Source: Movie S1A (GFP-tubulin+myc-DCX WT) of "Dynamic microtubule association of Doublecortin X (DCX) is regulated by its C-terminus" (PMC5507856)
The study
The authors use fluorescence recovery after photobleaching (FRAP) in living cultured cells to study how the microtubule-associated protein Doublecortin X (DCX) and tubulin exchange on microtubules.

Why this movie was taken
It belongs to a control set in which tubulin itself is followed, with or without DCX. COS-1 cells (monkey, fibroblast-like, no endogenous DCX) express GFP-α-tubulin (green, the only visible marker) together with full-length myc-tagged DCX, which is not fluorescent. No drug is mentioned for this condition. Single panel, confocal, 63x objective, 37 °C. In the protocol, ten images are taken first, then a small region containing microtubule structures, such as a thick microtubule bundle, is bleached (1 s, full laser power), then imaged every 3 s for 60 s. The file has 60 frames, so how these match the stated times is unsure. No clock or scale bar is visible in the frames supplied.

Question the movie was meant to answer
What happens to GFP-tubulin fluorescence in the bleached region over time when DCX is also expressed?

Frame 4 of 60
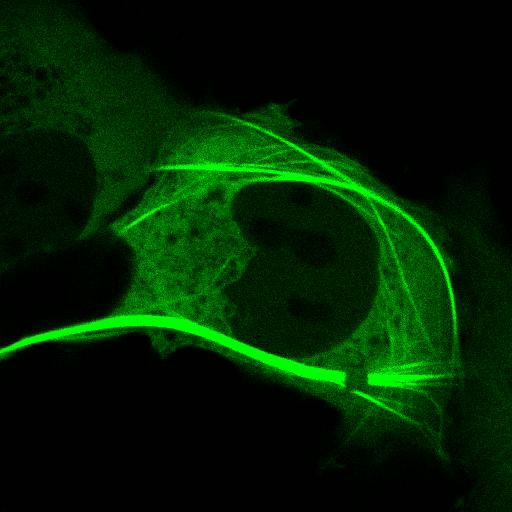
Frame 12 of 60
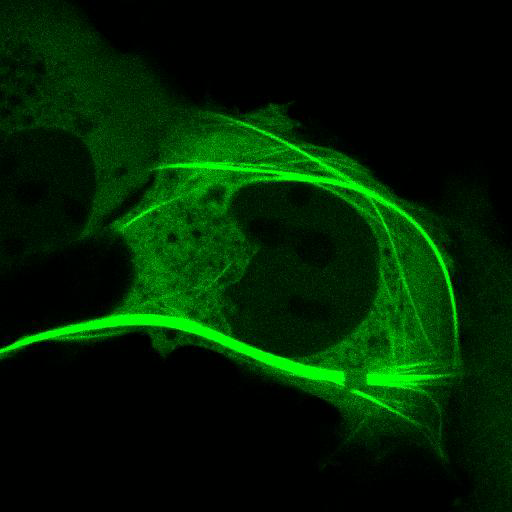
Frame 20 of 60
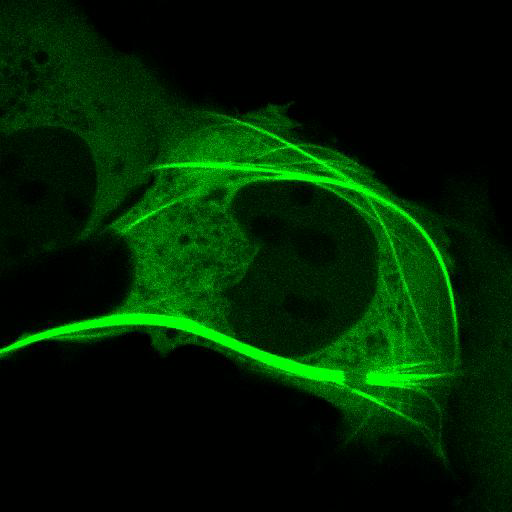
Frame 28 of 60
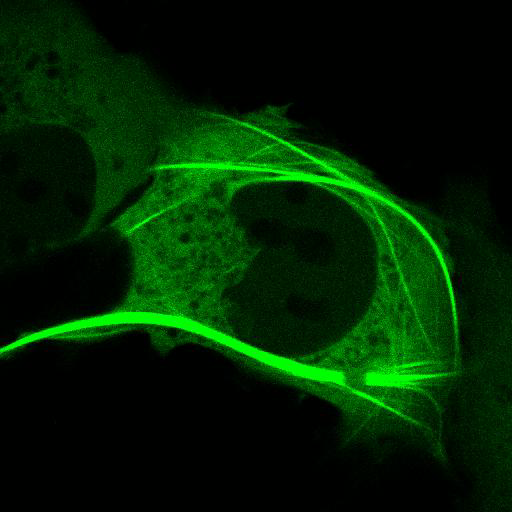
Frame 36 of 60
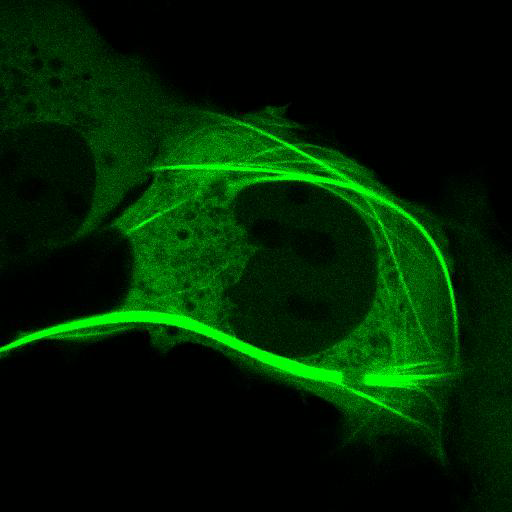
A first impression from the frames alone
One bleach pulse, two outcomes: the thin side branch refills while the adjoining thick cable stays dark. Seen: frame 4 shows both the cable stretch and the branch root interrupted. The root is dimly bridged by about frame 20 and continuous from about frame 28, while the cable gap stays near cytoplasmic brightness through frame 60. Established: free dimers diffuse in seconds, and lattice dimers are replaced mainly by end growth and shrinkage. Inference: both structures share the same cytoplasm, bleach and cell, so dimer supply cannot explain the difference. Turnover may depend on bundle thickness, crosslinking or local DCX density. A thin branch also needs only a few new microtubules to look repaired, and it may have been less fully bleached.

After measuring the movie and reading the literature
A thin side bundle refills beside a dark cable
In one cell, after one laser bleach, the short gap in one thin microtubule side bundle refilled while the middle of the neighbouring thick cable stayed dark, but the thin gap was about half as long and lay at the edge of the bleached square, so the comparison is not a fair one.

What cannot be tested comes first. This is one branch beside one cable in one cell (1 of 1). The images are clipped, the two cuts are unequal, and nothing marks doublecortin or growing microtubule ends. The refilling is seen; its cause is not.

A single laser square cut both a thick microtubule cable and the root of a thin branch in a COS-1 cell expressing GFP-tubulin and unlabelled doublecortin. The branch gap rises from 90 to 203 grey levels, time constant about 21 frames, while the cable centre goes from 89 to 134 and nearby cytoplasm from 67 to 91. Both start at background, so there is no sign that the branch was spared.

The cable lost 22-23 px of its length; the branch, at the square's lower-left corner, only 9-12 px. The edges also move: the cable's dark mark shifts left and narrows from 22.4 to 18.8 px, and the branch's bright end advances about 5 px. Some 2 px of this may be whole-image drift that my local registration did not remove. A fixed point first 4-6 px inside the cable's right edge climbs to 193, almost like the branch, but the left side reaches only 127. Measured from the moving edges, the margins gain only about 40 levels, which speaks against geometry as the full answer.

I then brought the cable's own margins together into a gap as long as the branch's. By the end its mean nearly equals the branch's (198-207 against 207-212). Its centre fills later and less: 116 against 155 at frames 20-24, and 145-155 against 184 at the end. The branch gained something extra in its middle. A few microtubules growing or sliding through would do, as would a neighbouring strand moving in; faster turnover in thin bundles is possible but untested.

None of five other tubulin movies has a comparable cut branch without osmotic stress (0 of 5); in the three sorbitol movies opened the bleached bundles stay dark. The paper enlarges this same box in Fig. S1A, where the branch root lengthens into the square by the last panel, without comment. Its thick-versus-thin comparison concerns doublecortin, which did not differ, and not tubulin. Separate stable and dynamic bundles are known in neurons.

Verdict: a real observation, partly supported interpretation. Short gap length and edge movement account for part; a modest excess in one branch stays unexplained. A fair test would cut equal lengths of thin and thick bundle, unsaturated, with labelled ends. Frame times are uncertain because Methods and movie key disagree.

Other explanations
1. Tubulin turns over faster in thin or DCX-poor bundles than in thick ones: about 25%. For: the central excess over the synthetic gap, the weak moving-edge recovery of the cable, and shared cytoplasm. Against: 1 branch in 1 cell, no DCX signal, saturation, unequal gaps. The paper's thick/thin comparison (n = 6 cells) found no difference, but for GFP-DCX and not tubulin.
2. A nearby unbleached strand swings or slides laterally into the root, or focus shifts: about 15%, not excluded. For: by late frames the ridge at the gap lies 1-2 px further from the cable than at frames 20-35, and a faint stub lies left of the root from the bleach on. Against: the branch further out moves by at most about 1.5 px and filling is gradual over about 20 frames. No z-stack exists to test it.
3. Branch less fully bleached: about 5%. Against: just after the bleach the ridge is 90 against 89 in the cable gap and no residual strand is visible.
4. Noise or display artefact: rejected for the refilling itself; gain about 110 levels (about 90 net) against a late scatter of 8.5. Clipping remains an artefact for fractional recovery.

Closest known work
Nearest, opened: PMC5507856 (source). Same cell and movie; slow tubulin exchange in DCX bundles and thickness-independent DCX exchange. Left as new: only an unexplained central excess in 1 thin branch for tubulin. 
PMC5746200 (opened in passages): in neurons, dynamic and stable microtubules segregate into separate bundles. Same idea of unequal stability between bundles in one cell; shown in the passages read by super-resolution and modification markers, not by FRAP in DCX bundles. 
PMC4542545 (opened, a check: no match for FRAP, photobleach or recovery): TPPP/p25 bundling. 
PMC2749942 (abstract only): a stable microtubule subset in COS cells guides kinesin-1. 
PMC4739764 (abstract only): kinesin-driven microtubule sliding in Drosophila neurons.

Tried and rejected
Duplicate frames. Residual unbleached strand. Rigid sliding alone, because the dark minimum itself fills. Geometry alone, because the synthetic short gap fills later and less deeply and the moving-edge margin gains little. Other tubulin movies as replicates: no matching branch without sorbitol. Not settled: the local registration returned near zero while whole-frame correlation gave about 2 px, so creep of the bundles is not cleanly separated from drift; a single growing tip or a lateral strand cannot be excluded.

